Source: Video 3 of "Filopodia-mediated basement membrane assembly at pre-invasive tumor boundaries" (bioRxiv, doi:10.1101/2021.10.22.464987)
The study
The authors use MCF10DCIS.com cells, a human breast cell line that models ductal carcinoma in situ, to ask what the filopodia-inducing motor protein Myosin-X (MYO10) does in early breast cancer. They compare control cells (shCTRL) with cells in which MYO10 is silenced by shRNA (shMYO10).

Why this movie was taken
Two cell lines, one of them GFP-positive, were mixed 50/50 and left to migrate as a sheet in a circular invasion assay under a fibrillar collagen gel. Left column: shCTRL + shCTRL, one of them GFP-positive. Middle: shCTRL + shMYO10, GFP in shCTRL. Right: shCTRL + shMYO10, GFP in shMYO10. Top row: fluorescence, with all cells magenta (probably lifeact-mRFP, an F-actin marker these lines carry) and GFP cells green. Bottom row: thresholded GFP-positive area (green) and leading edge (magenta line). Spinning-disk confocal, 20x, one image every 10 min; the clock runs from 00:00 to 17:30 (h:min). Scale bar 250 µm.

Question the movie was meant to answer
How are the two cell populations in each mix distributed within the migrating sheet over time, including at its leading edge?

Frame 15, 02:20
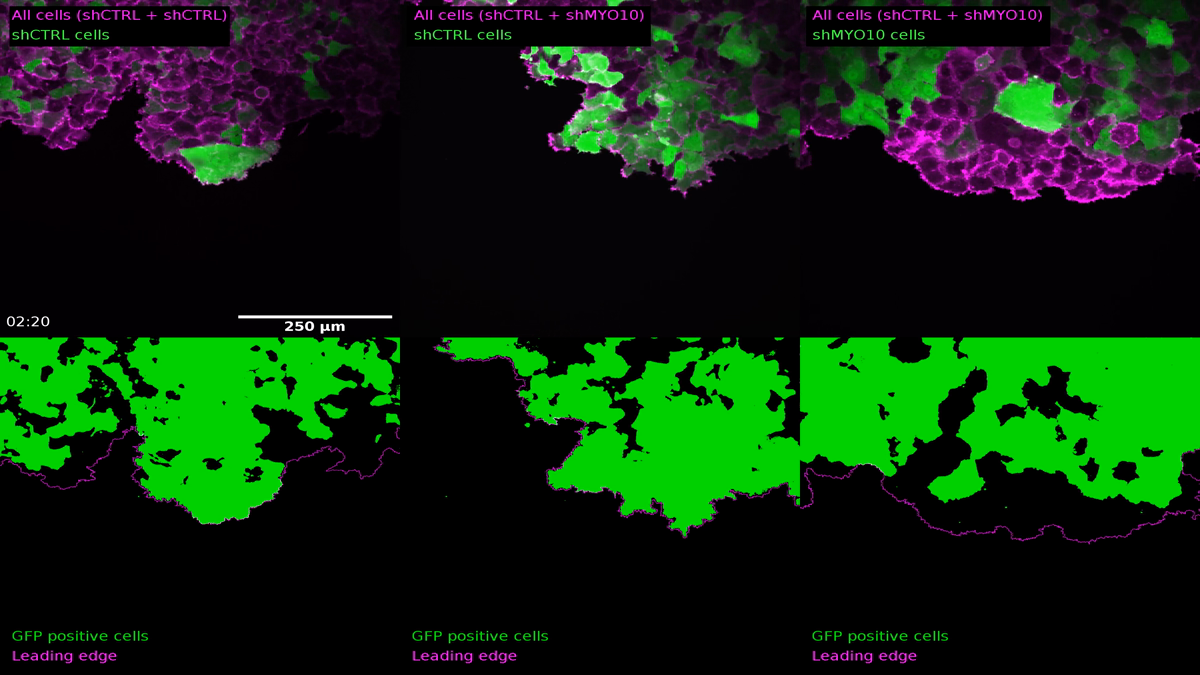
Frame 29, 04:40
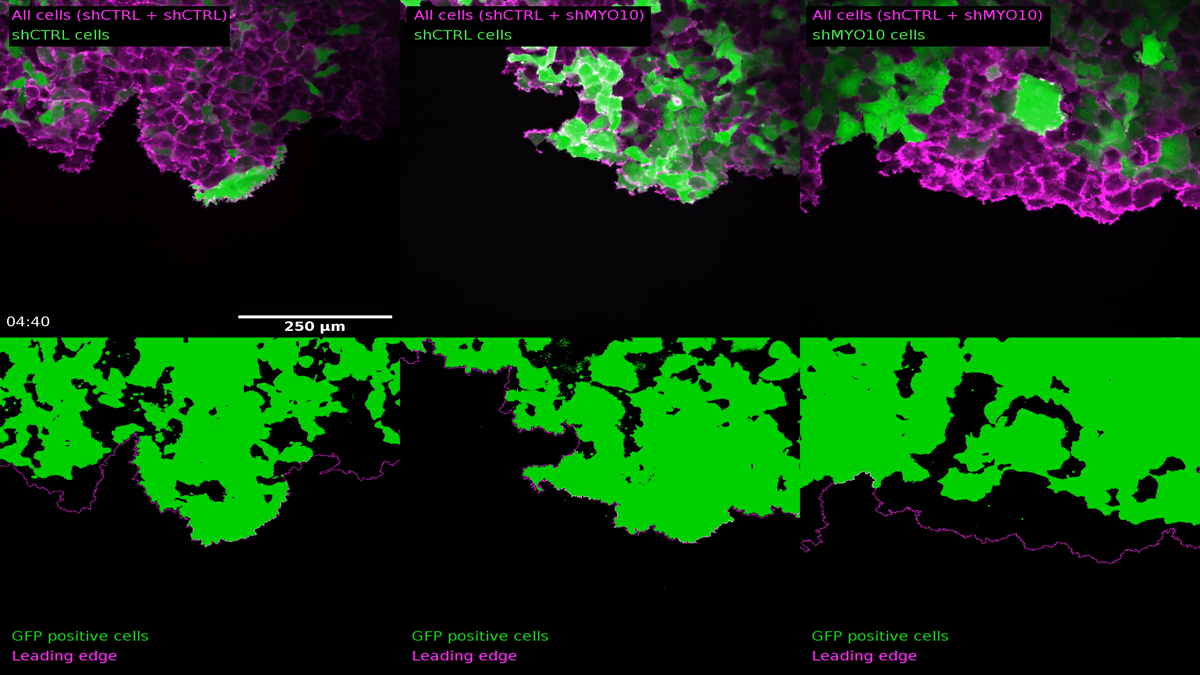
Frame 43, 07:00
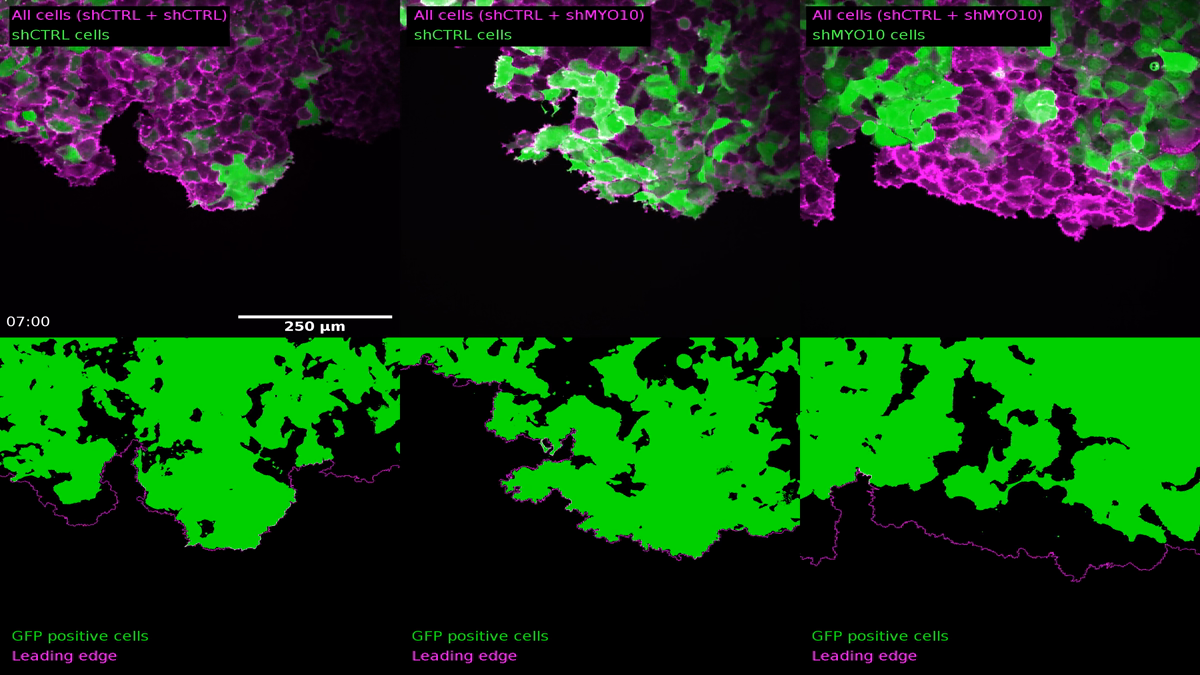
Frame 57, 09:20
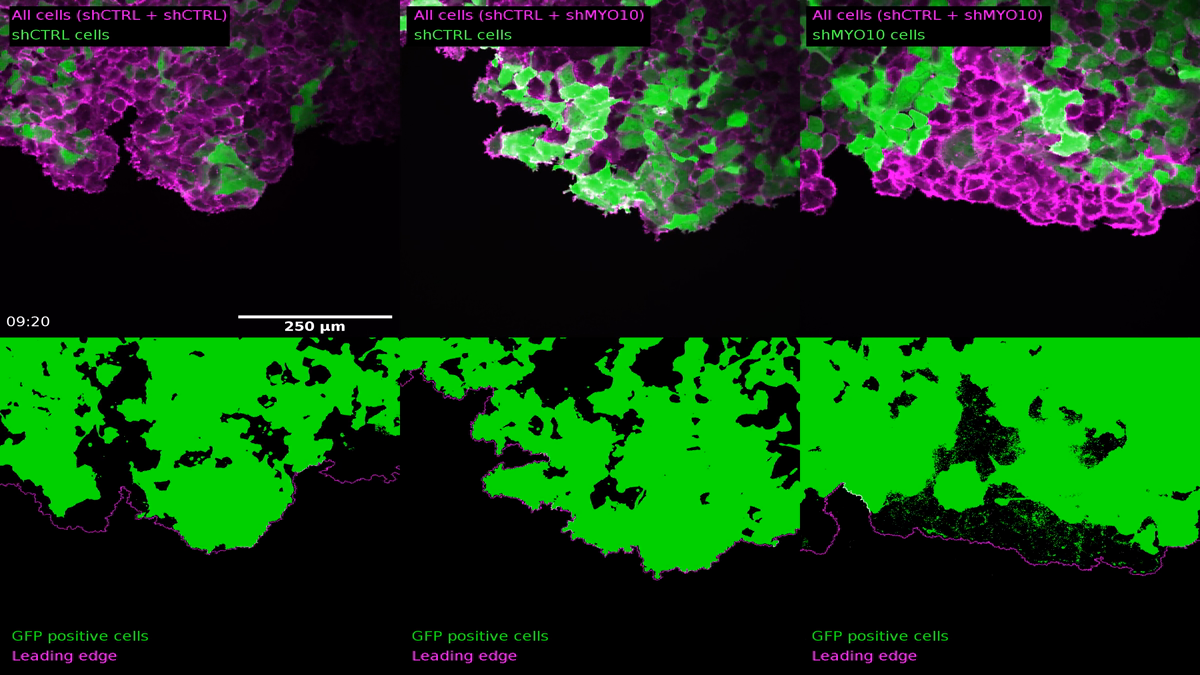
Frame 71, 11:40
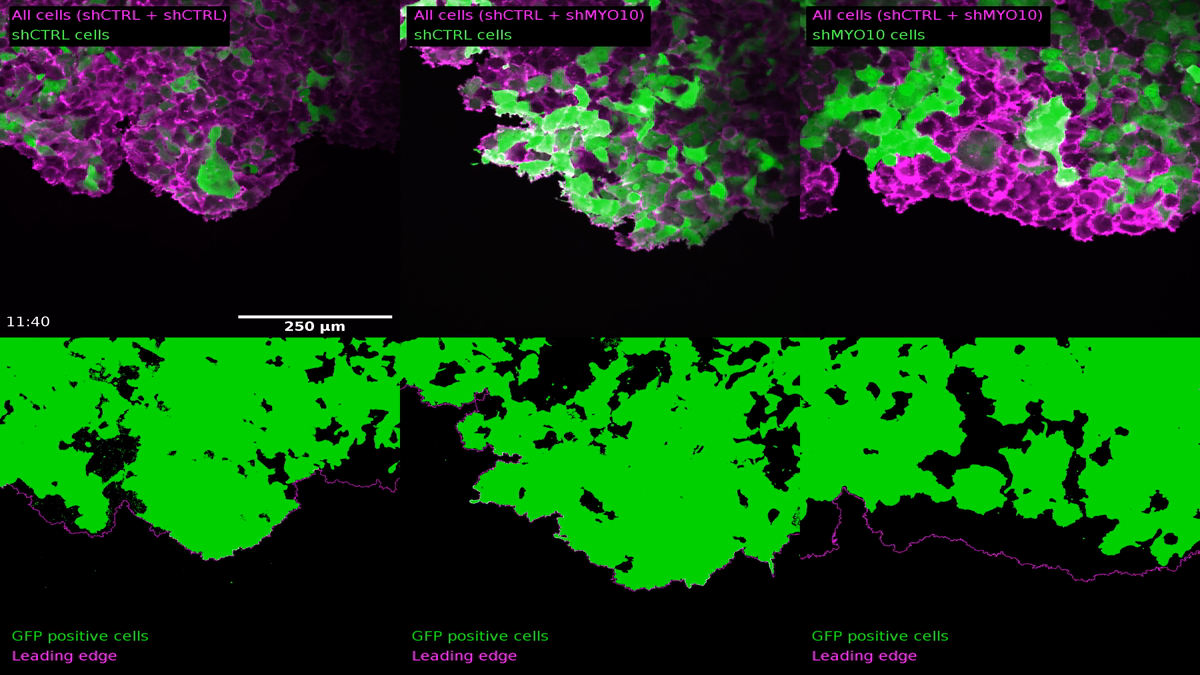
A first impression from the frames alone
A giant shMYO10 cell divides apparently three ways, and two of its products may fuse again. Seen: one very large shMYO10 cell rounds up inside a smooth F-actin ring from about 05:20, is cut into about three lobes at 06:40-07:00, and respreads as three bordered products by about 08:10. By about 10:30 the border between the two rear products is gone. Later only two outlines are clear. Inference: a polyploid cell or one with extra centrosomes made a tripolar division, then cytokinesis regressed between two products. That would keep giant cells in the population. Overlap of two cells would look similar. MYO10 knockdown is reported to raise multipolar spindles in HeLa and MDA-MB-231 cells (PMC12121739), but one event cannot link this division to MYO10.

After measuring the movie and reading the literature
Giant cell splits in three; two may rejoin
One giant breast-tumour-model cell rounds up and is cut into three pieces, and hours later only two clear outlines remain, one of which may hold two nuclei, as expected if two of the three pieces rejoined.

This is one event in one cell, and Video 3 has no nuclear, spindle or membrane label, so what follows about mechanism is inference.

A giant GFP-bright shMYO10 cell sits behind the GFP-negative rim in the right-hand mix. From about 05:10 it rounds up inside one smooth F-actin ring and its section shrinks from about 5,800 to 1,600 µm2. After 60-70 minutes as a sphere it is cut by a Y-shaped F-actin partition into three lobes at 06:40-06:50, all within the old outline. The lobes respread as three bordered pieces by about 08:00. A bright neighbour that rounded gave two products, so an ordinary division is visible under this display. The first reader's observation holds.

Whether two pieces rejoined is less certain. The border between the rear pieces is a clear ridge in 3 of 3 early profiles and still at 10:00-10:10. It does not fade in place: it moves to the left edge and is gone by 10:40, as sliding of one cell under another would also give. Later the rear outline shows two dark, nucleus-like ovals side by side in 10 of 14 frames measured, and the front outline one in 12 of 14. That two-plus-one pattern is what failed separation of two products would leave. The line between the paired ovals is dimmer than the body median in 4 of 4 late frames, but its height above the ovals is similar to that of the early border. A bright line and a small third dark spot in the rear outline late on, and a multilobed phase at 12:00-13:00, also speak for a hidden third cell. I put the three-way division at about 90% and the shared cytoplasm at about 55%.

Nothing ties this to MYO10. A giant GFP-bright cell is also present among shCTRL cells, and a weak survey of Video 1 showed no three-way division in either line. MYO10 knockdown raises multipolar spindles in HeLa and MDA-MB-231, but without more nuclei per cell.

The paper shows this cell as a still in Fig. 2B and measures only leading-edge coverage; I found no mention of the division. The sequence is known: confined HeLa cells divide three ways and some daughters re-fuse, and MCF10A, the parent family of this line, makes spontaneous tripolar mitoses at 1-2% with cytokinesis failure. Only the setting is new. Counts per line with nuclear and membrane labels would be needed before this said anything about MYO10.

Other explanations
1. Bipolar division plus an overlapping GFP-bright neighbour (about 7%). Against: all three lobes lie inside the outline of the single former ring at frames 41-42, and the green body on the left is much dimmer. For: one optical section.
2. Three products stay separate and A lies under or over B (about 40%). For: the border sweeps left as A's visible area shrinks (frames 56-64); multilobed group at 73-79; a late bright line and small third dark spot in the rear outline; the line between the ovals is about as high above its flanks as the early border. Against: the ovals lie side by side within one outline, the line between them is dimmer than the body median in 4 of 4 frames, and no third outline is clear in the last hours.
3. Mother already binucleate: possible and would favour three-way division; not resolvable. Two stacked mother cells: against, since they round as one sphere.
4. Death or blebbing: against, products respread and persist to frame 106.
5. Display artefact: against, continuous over many frames with no repeats.

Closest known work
Nearest: PMC3382600 (opened by passages): confined HeLa cells make viable three-daughter divisions and daughters sometimes re-fuse. Same sequence; differs in cell line and device.
PMC13325660 (opened by passages): spontaneous tripolar mitosis in MCF10A at about 1-2%; about 75% of one progeny class polyploid, attributed to cytokinesis failure and confirmed by live imaging. Same cell family and outcome, with nuclear labels and numbers.
LEFT AS NEW: only the setting, one giant MCF10DCIS.com shMYO10 cell in a sheet under collagen.
PMC12121739 (opened by passages): MYO10 knockdown raises multipolar spindles in HeLa and MDA-MB-231 without more nuclei per cell, which argues against cytokinesis failure as a MYO10-knockdown effect there.
PMC6721694 (opened by passages): heat-stressed MCF-7 and MGC-803, polyploidy and fusion linked to multipolar division.
PMC2289843 (opened by passages): unequal chromosome segregation in multipolar mitoses.
PMC9957731 (abstract only): giant cancer cells, multipolar endomitosis.

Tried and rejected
GFP mass balance: green saturated in about 90% of the bright pixels for most of the event. Total bright area as a test of sliding: 2,355 px at frame 54, 2,736 at frame 64, uninformative because cells spread and overlap. Nuclear count in the mother (frames 1-31): not resolvable. Oval size against Video 1 nuclei: not used for ploidy, as label, threshold and display aspect differ. Automated search for multipolar mitoses in Video 1: mostly interphase nuclei, debris and scale-bar text, 28 strips displayed per line, weak negative.

